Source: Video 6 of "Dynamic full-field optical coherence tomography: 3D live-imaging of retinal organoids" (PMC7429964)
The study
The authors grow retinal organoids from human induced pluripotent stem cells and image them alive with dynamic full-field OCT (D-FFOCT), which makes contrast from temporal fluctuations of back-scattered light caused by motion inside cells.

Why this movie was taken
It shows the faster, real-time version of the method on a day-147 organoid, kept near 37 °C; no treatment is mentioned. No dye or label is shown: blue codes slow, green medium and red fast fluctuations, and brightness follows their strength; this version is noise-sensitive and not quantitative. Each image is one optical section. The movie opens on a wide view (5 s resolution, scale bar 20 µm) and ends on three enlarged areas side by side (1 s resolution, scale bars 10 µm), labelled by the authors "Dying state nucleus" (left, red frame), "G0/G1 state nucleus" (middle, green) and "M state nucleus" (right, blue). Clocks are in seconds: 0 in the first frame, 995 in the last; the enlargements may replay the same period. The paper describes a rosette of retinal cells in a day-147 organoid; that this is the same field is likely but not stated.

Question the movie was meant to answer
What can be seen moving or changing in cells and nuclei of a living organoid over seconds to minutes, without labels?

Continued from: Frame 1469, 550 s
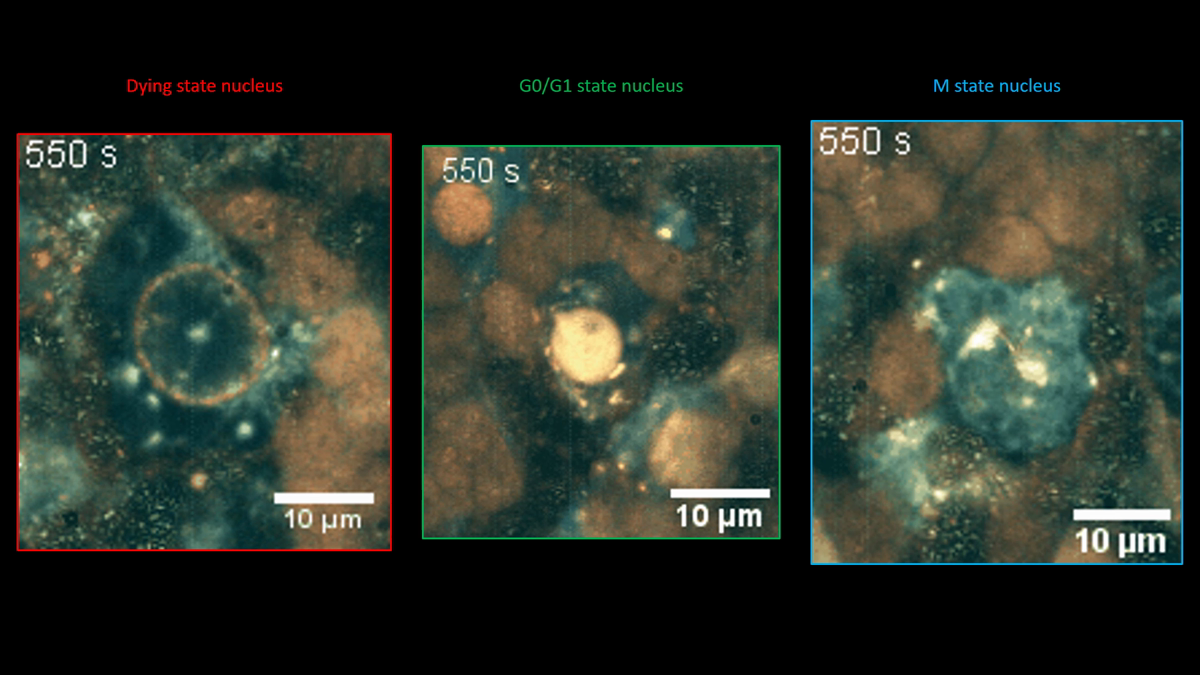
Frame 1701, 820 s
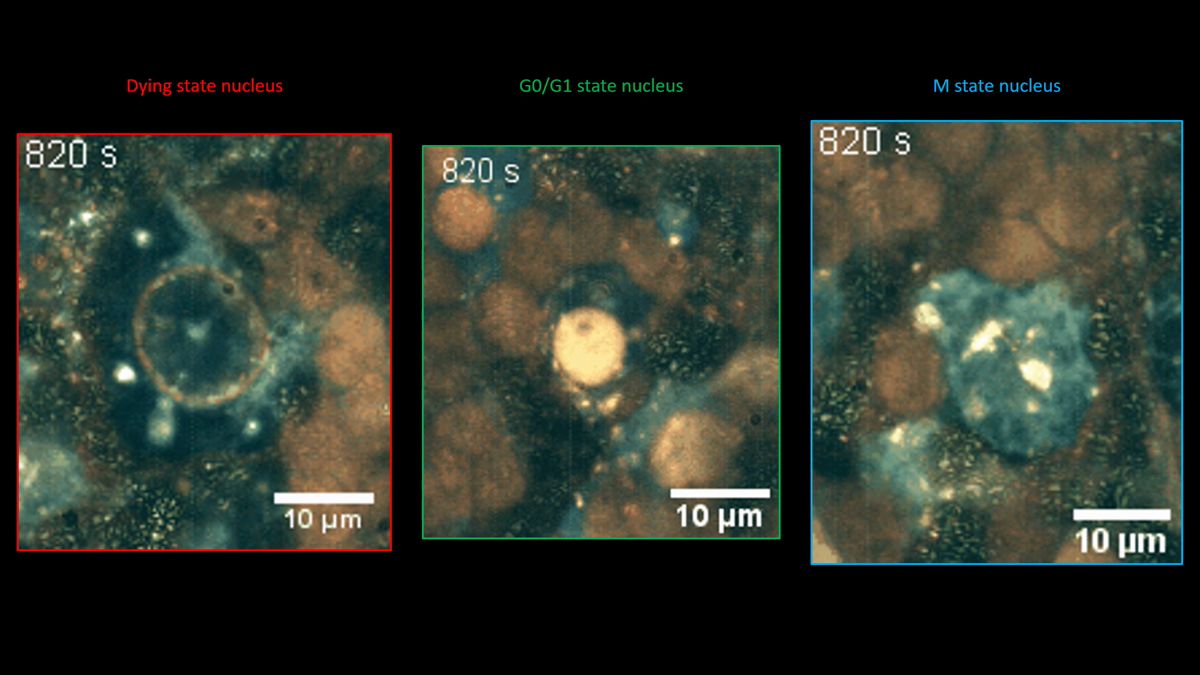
The labelled dying cell keeps a mobile cytoplasm around a static nucleus. Its ring holds size and shape and its central spot persists, somewhat less compact by the end. One strongly active granule stays beside the ring throughout, among its most intense around 600–685 s, so it is probably tethered or confined. A larger body below it appears by 595 s, is gone by 635 s and returns by 775 s, while another emerges at the cell's opposite end. Vesicles or organelles crossing the section, or switching activity, would explain this. Continued trafficking without nuclear shrinkage argues against classical late apoptosis, though slow degeneration remains possible.

In the labelled M cell, the strand between the two clusters persists and only becomes fainter from about 815 s; the clusters still sit about 6 µm apart, and a fainter spot has appeared away from them. A lasting link that changes activity or drifts partly out of the section fits this, whether an organelle, a track or chromatin.

The labelled G0/G1 nucleus is round again, so its angular edge was temporary. Its darker patch disappears around 600–660 s, reappears on one side by about 700 s and moves some 2 µm toward another edge by 820 s. It is therefore not fixed; nuclear turning with a nucleolus, or an organelle passing over the nucleus, could move it.

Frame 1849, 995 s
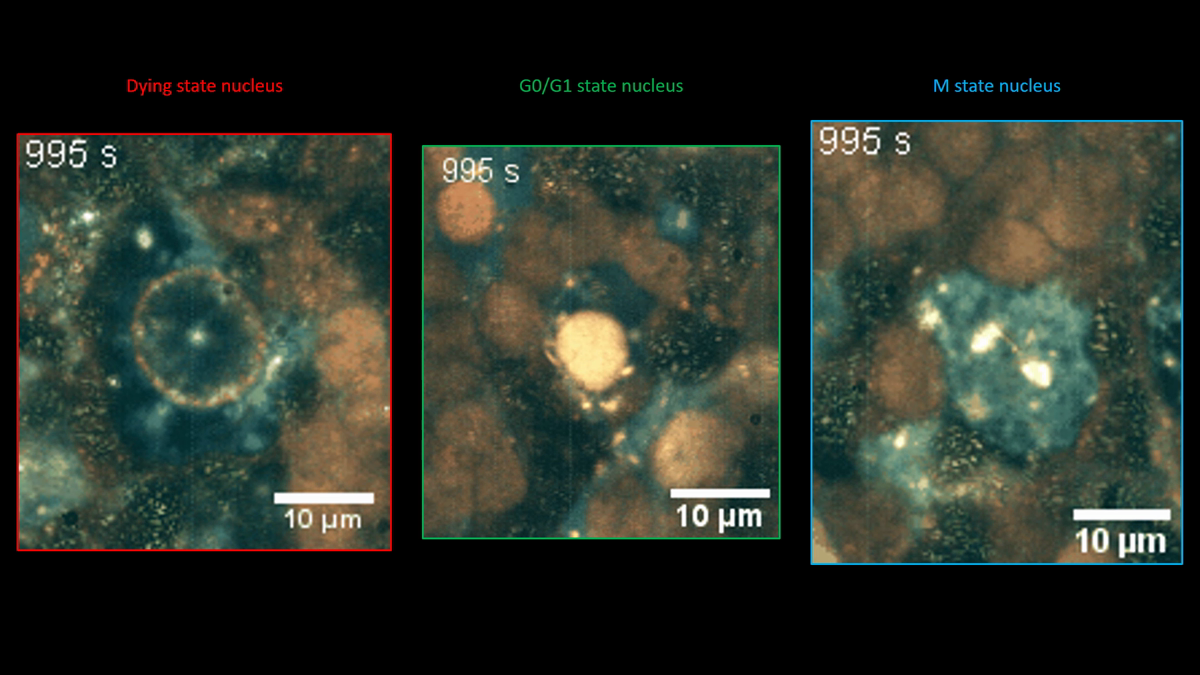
The labelled dying cell keeps exchanging organelles around an unchanged nuclear ring. The granule beside the ring moves outward by about 1.5 µm and dims by 880 s, leaving only a weak spot, so its earlier confinement was loose or temporary. The larger body below dims at 880 s, brightens from about 900 s and is almost gone by 995 s, while the granule at the cell's opposite end persists and an active streak builds along one flank from 940 s. Vesicles crossing the section, or switching activity, would explain this. The central spot becomes compact again, so its loosening was reversible, and slow degeneration remains unproven.

In the labelled M cell, the thin strand between the two clusters is dim until about 860 s and then clear again, with the clusters still about 6 µm apart. Its persistence favours a lasting link over passing vesicles, but does not prove a chromatin bridge.

The labelled G0/G1 nucleus stays compact and strongly active. Its darker patch carries on to the opposite edge by about 880 s and fades by about 925 s, moving too far for a nucleolus held still in this plane. Over 995 s, cytoplasmic contents rearrange far more than nuclear outlines, and no division or nuclear collapse is seen.

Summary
In this day-147 human retinal organoid, neural tissue held a stable architecture while the contents of individual cells kept moving. From 0 to 995 s, the rosette wall and the main streaks and dots of its core kept their arrangement, as expected for junction-bound cells with anchored, probably apical processes, although the tissue crept slowly and unevenly, by up to about 2 µm. Intracellular motion generates the signal. Slow cells and their inclusions changed most: active granules in one regrouped within tens of seconds and stayed to the end, and in another a granule brightened by about 600 s and moved inward. A pale cell lost more than half of its intense central area between 360 and 430 s and partly regained it. Most strongly active round bodies kept their size and place.

In the enlargements, the labelled dying nucleus kept its roughly 13 µm ring and central spot while granules appeared, moved and faded around it. The labelled G0/G1 nucleus stayed compact and strongly active as perinuclear granules rearranged within tens of seconds, and a faint darker patch repeatedly travelled across it. The labelled M cell reshaped two clusters about 6 µm apart; a thin strand between them was fragmentary at first, clear by about 500 s and dimmer for less than a minute after 815 s. No division or nuclear collapse was seen.

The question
The movie answers the question partly. It clearly shows, without labels, that cytoplasmic granules rearrange over seconds to minutes while nuclear outlines and tissue layout stay nearly constant. Wide frames at 0, 270 and 995 s show the stable rosette and changing slow cells; enlarged frames at 275 and 995 s show changed granules around stable nuclei, and reshaped clusters in the labelled M cell. It does not show a nucleus changing state: the dying, G0/G1 and M labels rest on appearance, without an independent marker. The record is also short for death: in the authors' day-28 movie, cells they label as dying change over tens of minutes to about three hours. A single section cannot separate movement out of plane from loss of internal motion.

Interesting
First, the labelled M cell is irregular, tens of micrometres from the rosette core, with stable cluster spacing and a lasting strand. Mitotic progenitors seen with this method in a younger organoid were rounded, close to the lumen, and one passed from prometaphase to telophase within 16 minutes (PMC10539404). This cell could be stalled in mitosis, or a non-dividing cell, possibly phagocytic, holding organelles. Confidence in the observation is high, in either identity low. Relocating it after fixation for phospho-histone H3, DNA, lamin and lysosome staining would test this.

Second, the labelled dying cell keeps a mobile cytoplasm around a quiet, intact nucleus. It could be degenerating slowly or be a healthy large neuron, perhaps a ganglion cell. Confidence is moderate that it is not in late apoptosis. Live caspase and membrane-integrity dyes, hours of imaging, then RBPMS staining would help.

Third, scattered compact nuclei fluctuate far more strongly than neighbouring nuclei, and most stay so for 995 s. In the enlarged one, a darker patch crosses the nucleus at least twice, in the same rotational sense. The strong activity could reflect a distinct chromatin state, cell type or stress; saturated, speckled cells in older organoids have been read as dying (PMC10539404). The patch could be a nucleolus in a turning nucleus or an organelle passing over it. Confidence is high in persistence, moderate in the patch's travel, low in cause. ATP depletion or transcription inhibition, with quantitative D-FFOCT, a nucleolar marker and stacks through the nucleus, would test it.

